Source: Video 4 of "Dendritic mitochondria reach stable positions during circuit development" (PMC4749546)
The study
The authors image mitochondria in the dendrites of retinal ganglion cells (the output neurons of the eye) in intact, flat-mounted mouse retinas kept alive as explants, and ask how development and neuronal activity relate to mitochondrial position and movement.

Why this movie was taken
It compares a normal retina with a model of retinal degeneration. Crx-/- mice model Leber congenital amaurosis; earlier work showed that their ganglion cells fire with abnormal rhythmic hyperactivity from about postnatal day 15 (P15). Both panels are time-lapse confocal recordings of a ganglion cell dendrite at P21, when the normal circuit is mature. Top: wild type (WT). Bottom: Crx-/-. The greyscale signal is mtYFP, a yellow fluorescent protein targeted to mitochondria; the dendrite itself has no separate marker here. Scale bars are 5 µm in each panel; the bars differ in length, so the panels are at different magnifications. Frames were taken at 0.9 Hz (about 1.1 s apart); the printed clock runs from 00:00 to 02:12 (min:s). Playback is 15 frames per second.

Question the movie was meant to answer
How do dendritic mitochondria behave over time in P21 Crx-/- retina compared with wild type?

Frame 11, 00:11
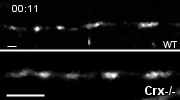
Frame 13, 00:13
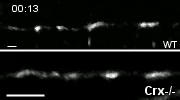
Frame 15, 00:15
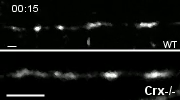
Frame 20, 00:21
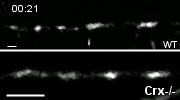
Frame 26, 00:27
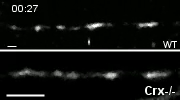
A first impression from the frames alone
A small mitochondrion shuttles repeatedly between two anchored neighbours. Seen: a compact mtYFP peak leaves the outer end of the first pair (clear at 00:13). It reaches the third body by 00:15-00:21, slips back by 00:27-00:31 and covers the third again at 00:33. It separates and returns near the first body's tail at 01:24-01:48, then lies against the third again at 02:12. The neighbours stay at their stations, so drift cannot explain it. Known: mitochondria in dendrites can move both ways on mixed-polarity microtubules, and mature dendritic mitochondria are mostly stationary. Inference: this mobile organelle has both travel and confinement, perhaps through an elastic tether, opposing motors or repeated docking at anchored mitochondria. Such a local shuttle could escape a motility score based on net displacement. Identity while merged is assumed, and a link to the mutant is not shown.

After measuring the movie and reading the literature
A mitochondrion moving back and forth between neighbours
In one nerve-cell branch from a degenerating mouse retina, one small mitochondrion went back and forth between two neighbours that stayed put, but the source paper already plots this track and it is best read as ordinary stop, go and reverse transport.

The tests that would settle cause and identity could not be run here: photoactivation, motor or microtubule perturbation, and further mutant dendrites. What follows concerns 1 organelle in 1 of 1 Crx-/- dendrites.

Mature ganglion cell dendrites normally hold their mitochondria still. In this mutant dendrite one small mitochondrion does move back and forth. Its kymograph track zigzags among straight bands. It leaves the tail of the first pair at about frame 12, stops short of the third body, slips back, covers the third body at frames 34-47, slides slowly off, separates at frames 75-78, dwells by the first pair's tail and starts out again at frame 114. Path is 12 µm, range 4.9 µm and net 2.0 µm, while neighbours hold to under 0.1 µm; signal lost at one station appears at the next. Drift and tilt do not explain that. The movie contains one full arrival on the third body; the early visit and the final position are approaches.

Confinement is not demonstrated. Random run directions give a range as tight or tighter in 40-53% of trials across 12 settings, though with 7-14 runs the test is weak. Normal P9 dendrites show start-stop-reverse tracks by eye in 2 of 2 movies and in the paper's figures; 0 of 2 P21 wild-type panels do. Two measurements go against a tidy comparison. An automatic detector was not specific and scored above its null even in wild type. The one P9 mover I could track reversed less than this one (path/net 1.8 against 6.0). So the reading of ordinary transport, retained in the mutant, is favoured rather than proven.

Fusion remains open. At frames 54-72 the two bodies look like one that later splits, and the third body is brighter relative to the first afterwards (0.99 to 1.63), yet the mobile one hardly dims and the fourth body brightens too. A single label cannot separate fusion from overlap.

The paper already plots this track. Fig. 6D is a longer kymograph of the same dendrite. By eye it shows a further return to the first body, then a thin track to the fourth; if that is the same organelle, it leaves its two neighbours. The text reports that Crx-/- mitochondria stay motile at P21 with near-normal immature movement patterns, and the motile score, movement within a minute, would count this one.

Related axonal work documents reversal and fusion with stationary mitochondria and pausing near them. Only the description of this single track as a shuttle is added.

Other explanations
1) Transient fusion with the third body, then stretching and fission. For: elongated body with shallow valley at frames 54-72, then a split; third/first peak ratio rises from 0.99 (frames 13-17) and 1.03 (24-28) to 1.63 (78-95) after the merge. Against: the mobile peak hardly falls (1.51 to 1.48) and the fourth body, not visited by this organelle, also brightens against the first (about 2.0 to 2.8), so focus or bleaching explains part of the rise. My earlier statement that the third body returns close to its old value was too strong. About 35% that some fusion occurs; compatible with the main explanation.
2) Tether or two-neighbour trap. For: repeated returns to the first body's tail region. Against: range no tighter than random-sign runs; Fig. 6D onward track if it is the same organelle. About 7%.
3) Different organelles leaving and returning, about 15%. For: merges hide identity. Against: one packet of 4-7% of signal is enough for each visit.
4) Tilt or drift, under 5%: neighbours fixed, reciprocal transfer, deep valleys.
5) Mutant-specific shuttle caused by hyperactivity: not shown; 1 dendrite, and similar P9 WT tracks.

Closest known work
Nearest: PMC4749546, the source (opened, passages and figures): same dendrite, same track in Fig. 6D. Left as new: only the word 'shuttle' and the measured path (12 µm against 2 µm net) and signal transfer of 1 organelle.
PMC4705540 (opened, passages): fly axons; stationary and moving mitochondria fuse and divide (27 of 35 events), and reversals are scored. Differs in organism, axon and test of fusion.
PMC6579510 (opened; abstract passage only): zebrafish axons; more pausing near a stationary mitochondrion, and direction changes go with longer pauses. Differs: axon.
PMC8319186 (opened, passages): TRAK2 links kinesin-1 and dynein; states that neuronal mitochondria reverse rapidly. Mechanism, not this event.
Other hits (PMC10011603 and so on): abstracts only, not opened.

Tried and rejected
First kymograph used wrong rows, discarded (redone). Drift and tilt rejected. Confinement tested by sign-randomised runs: no excess, 0 of 12 threshold settings; weak test. Automatic track detector rejected as non-specific: 5 of 5 panels beat the null, including both P21 WT panels. P9 tracking: 1 of 2 windows worked. Content exchange by peak ratio: ambiguous, partly against my first reading. WT detectability: WT is about four times coarser; a synthetic mover in an open gap of the WT kymograph is visible at 2 of 2 contrasts, but one overlapping a bright body could be missed. The bright diagonal at the end of the Video 1 kymographs was unexplained and not used.

